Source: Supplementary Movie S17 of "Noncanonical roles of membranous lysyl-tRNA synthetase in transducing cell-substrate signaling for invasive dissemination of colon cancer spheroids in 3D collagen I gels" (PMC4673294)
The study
The authors embed spheroids of human colon cancer cells in 3D collagen I gels and film them, to test what lysyl-tRNA synthetase (KRS), cell-matrix adhesion and signalling proteins such as the kinase FAK do in the behaviour of the spheroids.

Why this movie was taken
It belongs to a set in which FAK activity is altered with adenovirus. Here, parental HCT116 cells, which express KRS normally, were transduced for 12 h with control Ad-HA adenovirus and embedded as spheroids in collagen I (2 mg/ml). It is the comparison for spheroids given FAK constructs. Single panel, greyscale transmitted-light-type view, no fluorescent marker described. Imaging began about 3 h after embedding. The printed clock runs from 00:00 to 001:05:59, read as days:hours:minutes (about 30 h); the frame interval is not clearly stated. Scale bar 40 µm.

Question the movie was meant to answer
How do the shape and edge of the spheroid, and the positions of its cells, change over time in the gel, if at all?

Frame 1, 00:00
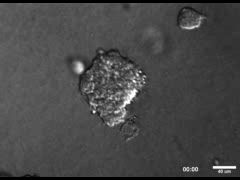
The system is a cluster of HCT116 colon cancer cells held in a collagen I gel, about 3 h after embedding. In other work, these epithelial cells adhere to one another through E-cadherin junctions and grip collagen through integrins such as α2β1. Engaged integrins activate FAK, which with Src and paxillin drives adhesion turnover, protrusion and ERK signalling. Whether a spheroid stays compact or sends cells outward depends on the balance between cell-cell cohesion and traction on the matrix. These cells express KRS normally, and the control virus should leave their own FAK signalling intact, so the movie tests what the unaltered system does.

At this point the spheroid is cohesive: its cells are packed so tightly, across roughly 110 by 130 µm, that individual borders are hard to make out. Its margin is mostly continuous, with a few rounded cells or blebs bulging out, so no cells are clearly streaming into the gel. The outline is already irregular, tapering into a lobe, and fine spikes along the flank beside it may be early protrusions probing collagen. A granular body about 30 µm across lies just off the lobe; it could be loosely attached cells or dying material. A smaller separate cluster bears one pointed tip, possibly a protrusion.

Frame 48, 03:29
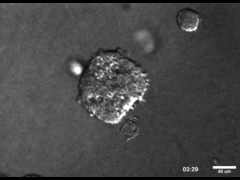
The spheroid is rounding up while one side of its edge grips or probes the collagen. The notch that set off the tapering lobe gradually fills in, and by 03:29 the lobe is part of a nearly continuous convex margin, with overall size changing little. That suggests cells rearranging within a cohesive mass, probably driven by cortical actomyosin tension and cadherin adhesion, which minimise exposed surface.

The small cluster follows the same trend: it loses its pointed tip within about the first hour and stays round, so any protrusion there was not sustained.

Meanwhile, short spikes along the flank beside the former notch become more distinct and persist for hours. They are probably actin-based protrusions engaging collagen through integrins, where FAK could act, although retraction fibres are possible. No cell visibly leaves the spheroid, so this is edge activity without dispersal.

The granular body barely changes, which now favours dead material over loosely attached, active cells.

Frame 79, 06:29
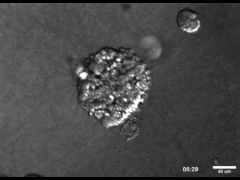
The spheroid is loosening its smooth, compact surface while staying cohesive. By the printed clock, now 05:29, individual rounded cells and dark clefts stand out within the mass, and the margin is lumpier. Cells are probably remodelling their junctions and contracting individually, although a focus shift could exaggerate the texture. The outline is only slightly larger, which could reflect spreading as well as growth.

From about 04:59 the lower margin draws out into a short, blunt point, so rounding is no longer the only trend. This may be a local, integrin-based pull on collagen, but no cell has left. The flank spikes shorten and partly merge with the edge, so they turn over, as protrusions or retraction fibres might; they are not steadily lengthening invasive processes.

A bright, rounded body shifts onto the opposite margin and appears as two parts overlapping it. It and the out-of-focus body across the spheroid had already swung away and back together by 03:29, while in-focus material stayed put, so its approach is probably an optical shift, not a cell joining; division is unproven. The small cluster remains compact with slight surface bulging, and the granular body stays inert.

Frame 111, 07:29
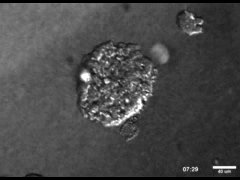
The spheroid is spreading unevenly into the collagen while staying cohesive. By 07:29 its margin has advanced about 10 µm on the side away from the granular body and along the adjoining flank, while the edge beside that body barely moves. Two hours is short for growth alone, so cells are probably flattening or shifting outward, through integrin traction that FAK could help turn over; swelling or a focus change could contribute. The rounded cells and clefts give way to finer texture, so the earlier loosening was not progressive. Short spikes still line the flank, the blunt point softens, and no cell leaves.

The small cluster changes most: a bulge at 05:59 becomes a blunt projection by 06:29, and by 07:29 at least two flank a notch. Lasting over an hour, this suggests protruding cells rather than transient blebs.

The bright body's two parts appear as one by 05:59, which argues against completed division; it now lies within the spheroid's outline, perhaps above or below it.

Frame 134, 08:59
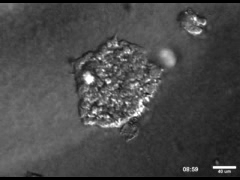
The spheroid is shifting from general spreading to pulling on the collagen at a few discrete points, which turns its rounded outline into a polygon. Beside the bright body, the margin extends a thin, smooth rim by 08:29; by 08:59 this has drawn out into a corner with fine spikes. The corner's tip meets a dark, out-of-focus spot that has lain there since about 04:29, so it may be blunter than it looks. A small peak on the neighbouring margin also becomes a thin spike, and the side facing the out-of-focus body bulges into a shoulder. Most of this change comes in the last half hour, and the spheroid widens from about 135 to 150 µm.

Corners joined by straighter edges suggest actin-driven protrusions gripping collagen through integrins, while actomyosin tension tightens the cell-bordered margin between them. FAK probably turns these adhesions over, but its activity is not visible here. No cell detaches, and the edge beside the granular body stays put.

The small cluster's two projections persist but become rounder, so they may be whole bulging cells rather than thin protrusions.

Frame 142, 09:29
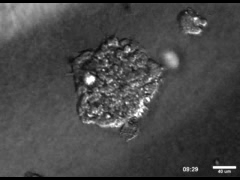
The spheroid is holding its grip on the collagen, so its polygonal outline persists with little change in overall size. The corner beside the bright body stays anchored, and a fine spike next to it reaches farther, about 13 µm into the gel. The thin spike on the neighbouring peak becomes fainter but still has a pointed tip in nearly the same place, so it has not clearly withdrawn; fading could mean thinning of the protrusion or a slight focus change. Lengthening at one contact while another holds or thins fits actin protrusions that probe collagen locally and last where integrin adhesions hold. FAK could drive that turnover, but the movie does not show it.

On the side facing the out-of-focus body, the shoulder sharpens into a corner as the indentation next to it fills, probably by cells spreading or shifting along the margin under tension. Cells inside also change their pattern of clefts, suggesting rearrangement, although uneven lighting affects this texture. No cell leaves. The small cluster keeps both projections, and the granular body remains inert.

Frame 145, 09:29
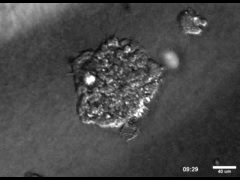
The spheroid shows no new behaviour here. The printed clock stays at 09:29, and the cells, corners and spikes match the previous view, so this appears to be the same time point repeated. It therefore cannot tell us whether the adhesions are stable or the cells have paused.

The state at this moment is still that of a cohesive, polygonal spheroid. Its corners and fine spikes probably mark where cells grip collagen through integrins, while cell-cell adhesion and actomyosin tension hold the margin between them together. No cell has separated from the mass. Whether these contacts mature into lasting outgrowths or let go can only be judged once the clock advances.

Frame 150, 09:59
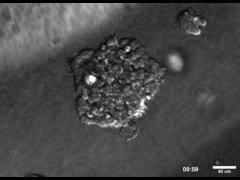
The spheroid keeps its broad corners while some of its finest contacts with the collagen turn over. Beside the bright body, the corner stays drawn out, but the spike next to it, which had reached about 13 µm into the gel, is now a shorter, fainter stub. On the neighbouring peak the faint pointed tip is still there, so the spikes do not all let go together. This is expected if thin actin protrusions probe the matrix and retract where their integrin adhesions fail, though a slight focus shift could also hide a tip.

Just below that corner, the margin bulges outward by a few micrometres, deepening the indentation between them. Cells there are probably shifting or spreading locally, since overall size hardly changes. Rounded cells near the opposite upper margin stand out more clearly, perhaps through loosening or rounding, although the lighting is also changing.

No cell leaves the spheroid. The small cluster keeps both projections, and the granular body remains inert. The out-of-focus body shifts about 8 µm, in step with the bright body on the far side, so this is probably optical and tells us nothing about attraction or retreat.

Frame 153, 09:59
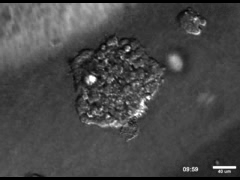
The spheroid shows no new behaviour here: the printed clock stays at 09:59, and its corners, spikes, rounded cells and clefts all match the previous view. This is most likely the same time point repeated, so the lack of change is not evidence that the cells have paused or that their adhesions have stabilised.

The spheroid at about 10 h therefore remains a cohesive, many-cornered mass with no cell separated from it. Its broad corners have held for about an hour, while one fine spike has shortened and another remains as a faint tip. That fits several cells sharing a grip on collagen at a corner while single thin protrusions are less secure, though adhesions themselves are not visible. Whether any corner becomes a lasting outgrowth has to wait until the clock advances.

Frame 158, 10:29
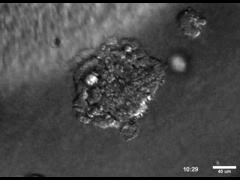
The spheroid is loosening along its lower margin while staying one mass. The edge there, nearly continuous half an hour ago, now breaks into rounded lobes with dark clefts between them, and the adjoining bulge moves outward by roughly 5 µm. Marginal cells are probably contracting individually or weakening contact with their neighbours, perhaps as actomyosin tension outpulls cadherin junctions. A round outline about 20 µm across also becomes distinct below the bright body; it could be a cell rounding up, perhaps before mitosis, but no division is seen.

Caution is needed because contrast drops together in the spheroid, the small cluster and the granular body, so a focus or lighting shift may alter these shapes. The granular body now reads as a full circle, which makes my earlier "dead material" reading less secure.

Beside the bright body, the outer rim remains but the corner's spikes are hard to see against the changed lighting, so their retraction is unproven. The small cluster's notch becomes shallower as its projections persist. No cell leaves.

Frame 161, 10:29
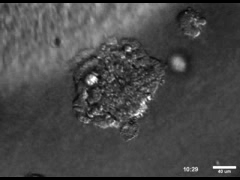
The spheroid shows no new behaviour here: the printed clock stays at 10:29, and its lobes, clefts, corners and rounded cells match the previous view. This is most likely the same time point repeated, so it cannot tell us whether the loosened lower margin has stabilised or is still opening.

At this moment the marginal cells there still bulge as separate lobes but remain joined to the mass, so loosening has not become dispersal. The round outline below the bright body is unchanged and shows no sign of division, which leaves mitotic rounding only a guess. If the lobes come from contraction or weakened cadherin contacts, the clefts should persist or deepen once the clock advances; if a focus or lighting shift made them, they should disappear when the view becomes even again.

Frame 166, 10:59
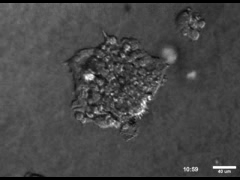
The spheroid is pulling on collagen at several separated points while its cells round up individually within the mass. With even lighting restored, the corner beside the bright body is sharply drawn out, so this grip has lasted about two hours, though lighting hid how it changed in the last half hour. The neighbouring peak has lost its earlier spike since 09:59 and now carries another, about 13 µm long, on the side toward that corner, which suggests repeated probing by actin protrusions. On the opposite side, the shoulder narrows to a point, and taut edges between corners fit actomyosin tension between integrin anchors.

Rounded cells and clefts persist along the lower margin although the granular body's outline softens, which favours real loosening over focus alone. The small cluster also resolves into distinct round cells, probably through weaker junctions or contraction. No cell has left.

The out-of-focus body jumps back about 20 µm to overlap the pointed shoulder as the lighting evens out, and the bright body steps the same way. The move is therefore probably optical, and contact is unproven.

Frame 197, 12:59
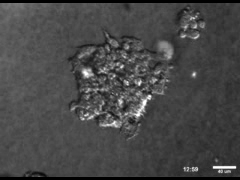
The spheroid is committing individual cells to the collagen, though none has left. At the peak beside the spiked corner, the cell behind the spike changes from rounded to spindle-shaped by 11:59. It stays that way, tapering into a thicker process that points outward. This looks like front-rear polarisation, probably with actin and integrin adhesions stabilising a protrusion instead of letting it withdraw like the earlier spike.

On the flank above the persistent spikes, the taut edge gives way from 11:59. By 12:59 a flat, angular sheet with a sharp corner has spread there, probably a lamella, while the margin under the out-of-focus body becomes indented. The corner beside the bright body lengthens until about 11:59, then shortens by roughly 15 µm as a second thin process appears above it, so that long-held grip is also being remodelled.

The lower margin splits into deeper lobes, supporting real loosening. Cells in the small cluster stand out further as spheres, without dispersing.

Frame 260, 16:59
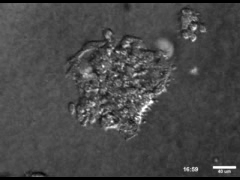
The spheroid is now pushing individual cells out past its margin while the rest spreads as a joined sheet. The spindle-shaped cell at the peak keeps its pointed process until about 15:59 as its body moves outward. By 16:59 it is a ball about 15 µm beyond its earlier position, tethered by a narrow neck. The process was therefore not lasting, as I had suggested; its integrin grip probably failed, or the cell is rounding for mitosis or death, though no division is seen.

At the opposite lower corner, a marginal lobe separates from about 14:59 into an oval body with a clear gap beside it. This is the first apparent detachment, although a link may lie out of focus.

Along the bright-body corner, the margin stretches into thin strands reaching farther outward, probably elongated cells under tension. The flank's angular sheet joins its neighbours as the notch fills, and its spikes lengthen, suggesting collective advance through renewed actin protrusions.

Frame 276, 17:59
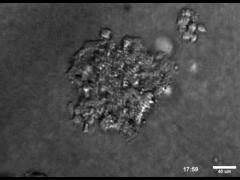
The spheroid's collective advance along the flank is stalling or being remodelled, and it now shows more rounded, bulging edges. Through 17:29 the flank sheet kept its fine spikes, some slightly longer. By 17:59 those spikes are indistinct, a bright round body about 14 µm across bulges at the sheet's lower corner, and a bead of about 8 µm sits where a spike had ended. Probably protrusions lost their integrin grip and collapsed, leaving blebs, a rounding cell or fragments. Focus and lighting also shift in this last half hour, so spike loss is not certain.

The ball-shaped cell at the peak broadens and sits closer to the margin, its neck no longer clear. It has neither divided nor escaped. The lower margin extends a short new lobe, so outward bulging continues there. The oval body fades without moving away, making my earlier "detachment" less secure.

Near the bright body, the separate strands now read as one smoother arc, perhaps by merging. One outlying cell in the small cluster becomes more pointed but stays attached.

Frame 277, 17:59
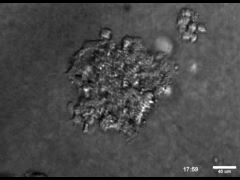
The spheroid shows no new behaviour here: the printed clock stays at 17:59, and its margin, rounded cells and bright flank edge match the previous view. This is most likely the same time point repeated, so it cannot show whether the lost flank spikes have really collapsed or are only out of focus.

The spheroid at this moment is about 185 µm across, against roughly 110 by 130 µm at the start. HCT116 cells in culture are known to double in roughly a day, and one doubling of a compact ball would widen it by only about a quarter. Growth alone therefore probably does not explain the expansion; loosened cell-cell contacts and integrin-based spreading into the collagen likely add to it, although a single focal plane cannot measure volume. The ball-shaped cell at the peak still touches the margin, so clear single-cell escape remains unproven.

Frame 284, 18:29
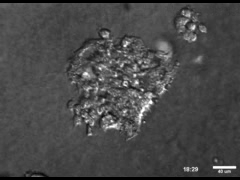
The spheroid is still gripping the collagen along its flank as a joined sheet, so the collapse I suggested at 17:59 now looks mostly like a focus effect. By 18:29 short, dense spikes again line a straight margin running from beside the large out-of-focus body toward the lower tip. The bright round bulge is gone, and a spiked edge fills the notch beside it. Rapid regrowth is possible, but the small cluster also sharpens, which favours refocusing. The straight edge fits many actin protrusions sharing the load through integrins while junctions hold the cells in line.

Elsewhere, the lobe on the lower margin extends about 6 µm farther, so bulging there continues. The opposite corner looks blunter, probably having released some grip. The ball-shaped cell at the peak is rounder, on a narrow contact, without dividing or escaping. The oval body reappears in outline beside the lower margin, so its fading was not loss, though detachment remains unproven.

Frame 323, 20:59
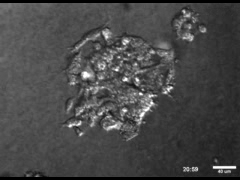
The spheroid is shifting from rounded bulging toward elongated cells that pull on the collagen, while its collective flank loses its straight front. Along the margin between the peak and the bright body, a long strand steadily separates from the mass, leaving a smooth gap by 20:59; it is probably one or more spindle cells stretched between anchors. A fine process just outside the peak from 19:59 continues the strand's outer edge, so it probably belongs to the strand. The ball-shaped cell beneath it becomes angular without dividing, which makes impending division look less likely.

At the lower corner, the lobe swings sideways by roughly 15 µm by 18:59, a pointed cell projects beside it from 19:59, and the oval body elongates, suggesting a living, polarising cell. These changes fit renewed integrin-based traction with weakening cell-cell contact, though full escape is unproven.

The flank splits at a notch from 18:59, mainly because the lower corner of its upper part pushes out by roughly 10 µm with fine processes, while the edge above moves little. Spikes persist on both sides, so cells there keep their grip but no longer share one continuous front.

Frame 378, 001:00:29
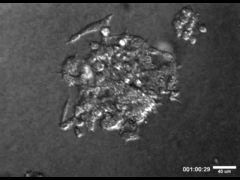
The spheroid is now giving up elongated cells at its edge, while most of its mass stays joined. The strand beside the peak moves outward by about 12 µm, mostly before 22:29 and only slightly afterwards. By 24:29 (clock 001:00:29) it is a spindle about 90 µm long, with a broad end reaching past the peak cell. A clear gap separates most of it from the mass, but that end still lies against the peak cell. It may be more than one cell, probably stretched between integrin anchors as cadherin contacts fail; once freed it settles instead of moving on.

The oval body at the lower corner gradually narrows into a second spindle, roughly 40 µm long, alongside the mass. This supports a living, polarising cell; it still touches the pointed cell at its end.

The peak cell is compact and rounded again by the end. The corner near the bright body also rounds up, losing its upper point. The upper flank's lower corner keeps outward spikes, and the small cluster buds another round cell without elongating.

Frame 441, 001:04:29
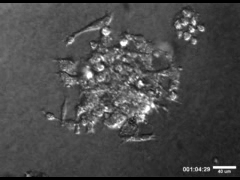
The spheroid is now sending cells into the collagen from several edges at once, with most of its mass still joined. At the lower corner, the pointed cell moves outward by about 30 µm over four hours, covering some 20 µm in the first two and slowing after that, with a fine process ahead and a thin thread trailing to the margin. This looks like front-rear polarised migration: integrin grips probably form ahead while rear adhesion or junctions give way slowly, so escape is incomplete. The nearby spindle stays in place.

At the granular body, the outer rim, which had kept a length of about 25 µm since the start, stretches to roughly 55 µm along the margin, mostly by 03:29. At least one living cell therefore lay at that edge, even if the rest is inert.

The corner near the bright body sharpens again from about 02:59, ending with two thin outward processes, so its earlier rounding was temporary. Longer, separate spikes also appear on the flank.

The long spindle's far end becomes knobbed from about 02:59 without moving off; the knob may be a cell body. The small cluster's cells round further apart but do not elongate, so loosening alone does not produce invasion.

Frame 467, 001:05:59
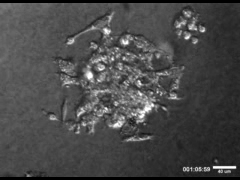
The spheroid ends the movie still attached to collagen at many points, but its most advanced cells have mostly stopped gaining ground. On the upper flank, the beaded margin becomes a taut, inward-curving edge between a sharp upper corner and a lower corner with an outward spike. Probably actin protrusions anchor the corners through integrins while actomyosin tightens the edge between them.

The pointed cell at the lower corner slips back about 4 µm and rounds slightly, keeping its front process, so its slowing outward run has stalled. The long spindle thins between its broad end and the knob, and the knob stays put, so both ends probably still hold. The elongated body beside the granular one now tapers like a single spindle cell.

Over 30 h, these control cells went from a compact mass to a ragged one about 230 µm across, by collective spreading plus a few elongated cells. Complete escape remains unproven, and FAK's role needs the comparison movies.

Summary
HCT116 spheroids hold together through cell-cell junctions while integrin-based traction pulls their edge cells outward; shape reflects that balance, though this unlabelled movie shows no molecules. The spheroid began compact, about 110 by 130 µm, and rounded up by 03:29 as its lobe joined the margin. It then spread unevenly (07:29), and by 08:59–09:29 straight edges joined sharp corners, probably collagen anchors under actomyosin tension. Thin spikes came and went while broader corners lasted longer. From 10:29 the lower margin broke into rounded lobes, and from about 11:59 individual edge cells polarised, some only temporarily. By 17:59 the mass was about 185 µm across. Elongated cells dominated later: a strand peeled away by 20:59, moved outward mainly before 22:29 and became a roughly 90 µm spindle, and a pointed cell advanced about 30 µm by 001:04:29, mostly in the first two hours, then stalled. At 001:05:59 a ragged, mostly joined mass spanned about 230 µm. Division was never clearly seen.

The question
The movie answers this clearly for overall shape, and partly for cell positions. The compact, continuous margin at 00:00 becomes polygonal at 09:29, lobed by 10:29–17:59, and ragged with projecting sheets and spindle cells at 001:05:59. Cells move outward on most sides, collectively and as a few individuals. Complete escape is unproven, because the apparent gaps lie in one focal plane and several outer cells still seem to touch others. Lighting and focus changes blur details around 10:29 and 17:59, and the two out-of-focus bodies shift together, so their movements say nothing about the cells. FAK's contribution cannot be judged from this film alone. In the next film in file order, probably the kinase-dead FAK one, several cells lie well clear of the mass by about 30 h; in the one after, probably KRS-knockdown cells with control virus, spheroids hardly change shape. Single spheroids and inferred identities prevent a firm comparison; if this file is S18, these cells carry kinase-dead FAK and are not the control.

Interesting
First, the small cluster separated into round cells (17:59, 001:05:59) without elongating. Loosening and invasion may therefore be separable, with invasion depending on cluster size, matrix contact or viability. The contrast is clear, its cause is not, and there is only one such cluster here; a small cluster in the next film also stayed in place while its larger neighbour dispersed. Test: film size-sorted spheroids with viability, E-cadherin and active-integrin labels.

Second, several spindles lie along the margin instead of pointing away from it, including the long strand and the cell beside the granular body. That cell stretched from a rim that had kept its length for about 24 h, so a quiet edge can still hold a cell able to elongate. Cells may follow circumferential collagen or a boundary left by the expanding mass. The orientation is visible; guidance is a guess. Test: image collagen by reflection or second-harmonic microscopy in 3D, then align or crosslink fibres.

Third, broad corners outlasted fine spikes, and concave edges stretched between them, most clearly on the flank at 001:05:59. Cells may share traction at a few anchors. Confidence is moderate for the pattern, low for the mechanism. Test: paxillin and actin reporters with traction microscopy, plus myosin inhibition or laser cutting.

